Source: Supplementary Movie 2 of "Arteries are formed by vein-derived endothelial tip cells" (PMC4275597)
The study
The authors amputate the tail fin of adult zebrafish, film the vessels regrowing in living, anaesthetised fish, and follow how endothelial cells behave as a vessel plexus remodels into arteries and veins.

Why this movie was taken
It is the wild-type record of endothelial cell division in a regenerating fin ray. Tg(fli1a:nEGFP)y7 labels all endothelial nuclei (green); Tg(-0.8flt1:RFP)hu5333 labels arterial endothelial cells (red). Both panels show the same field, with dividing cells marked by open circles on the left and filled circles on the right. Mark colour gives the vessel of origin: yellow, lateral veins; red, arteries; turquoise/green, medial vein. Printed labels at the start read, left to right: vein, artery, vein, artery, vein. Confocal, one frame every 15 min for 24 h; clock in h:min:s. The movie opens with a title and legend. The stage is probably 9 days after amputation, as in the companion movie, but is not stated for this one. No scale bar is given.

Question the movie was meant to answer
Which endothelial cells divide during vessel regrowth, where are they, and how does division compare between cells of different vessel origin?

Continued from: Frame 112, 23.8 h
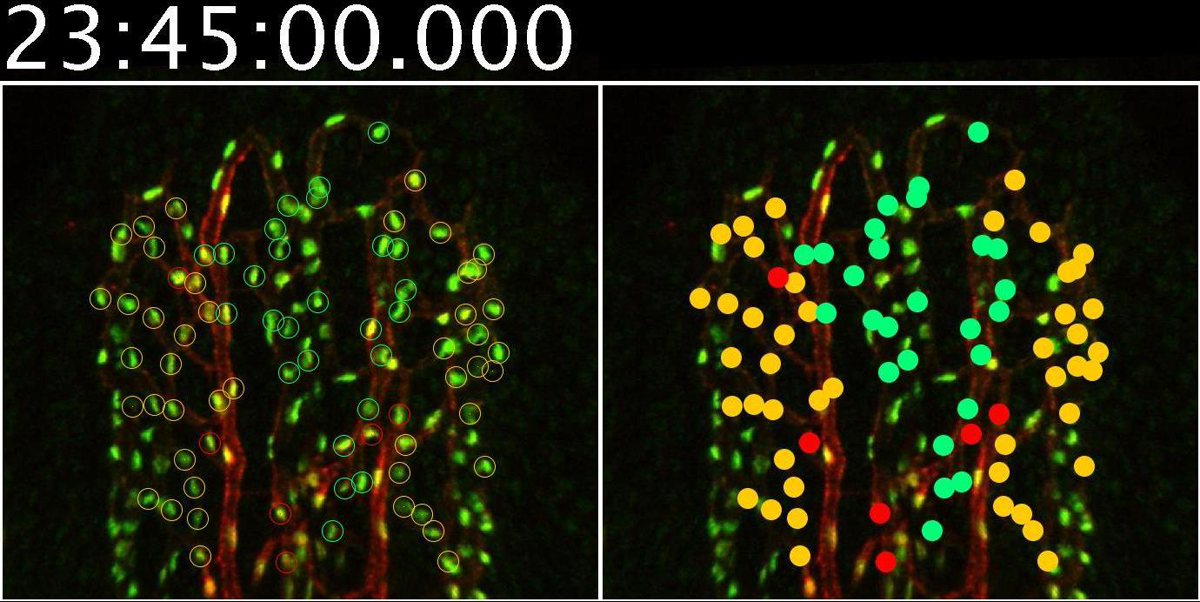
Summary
The regenerating fin ray extends its plexus by coupling endothelial division, mainly in vein-derived cells, with migration and sprout fusion. At 00:00, arteries arched to the lateral veins, and medial-vein sprouts ended blindly before vessel-free tissue. Medial-vein cells divided in a burst, in stalks and near tips, so their marks rose from about 13 to 24 by 04:30; later clear cases were stalk cells at 07:15, 10:00, 12:00 and 12:15. Lateral-vein cells kept dividing from the first hours to 23:15. From about 03:00 a medial branch joined the artery–vein arch, and two of its cells crossed to build a new distal sprout. By 10:15 the leading sprout's side branch had turned down toward that arch, probably forming a loop.

From about 12:00 the leading sprout bent back toward the opposite artery, drawing cells from behind. Migration then dominated, with occasional divisions; lateral-vein cells entered the shoulder sprout and moved toward arteries. By 23:45 an flt1-positive vessel ran almost continuously from that artery to the distal apex, with vein-derived nuclei along it. Distal loops had largely closed, but lumen and flow were not visible.

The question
The movie answers this partly. Dividing cells come mostly from veins, and they lie in arches, stalks, connecting branches and close to sprout tips. At 00:00 the marks included four artery-derived, about 13 medial-vein and 23 lateral-vein cells; at 23:45 they numbered about six, 26 and 45. Because only dividing cells were marked, this near-doubling means each divided about once; the useful comparison is how many were chosen. Two lateral veins contribute to one total, so the medial vein is not clearly less active per vessel. Artery-derived cells divided rarely, at about 03:00, 04:00 and 12:00. Several clear divisions followed dimming and spreading of the nuclear reporter, as when the nuclear envelope breaks down, whereas many marks merely bunched and parted. True division rates cannot be given: non-dividing cells are uncounted, and some cells leave the field. In zebrafish vessels elsewhere, cells likewise proliferate in veins and migrate toward arteries [PMC8918813].

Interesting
1. Vein-derived cells enter flt1-positive routes and arterial trunks (04:30 onward; clearest at 23:45). They may become arterial, extending arteries despite little arterial division. Position is fairly certain, identity change is not, since nuclei may merely overlap in projection. Photoconverting single venous cells, then measuring flt1 and other arterial markers in three dimensions, would test this.

2. Sprout leadership is unstable: followers drew level with leaders in the apical (10:15) and shoulder (18:30) sprouts, while another follower slipped back (20:45). Cells may compete for tip position, perhaps through Notch and VEGF signalling. The rearrangement is clear; its cause is a guess. Mosaic Notch inhibition with membrane labelling would test it.

3. Some sprouts gained cells without a marked division, including the inward branch growing toward older vessel (about 07:00) and the leading apex, restocked around 18:00. Migration may sustain outgrowth when local division is scarce. I am moderately sure. Blocking the cell cycle briefly while filming would test this.

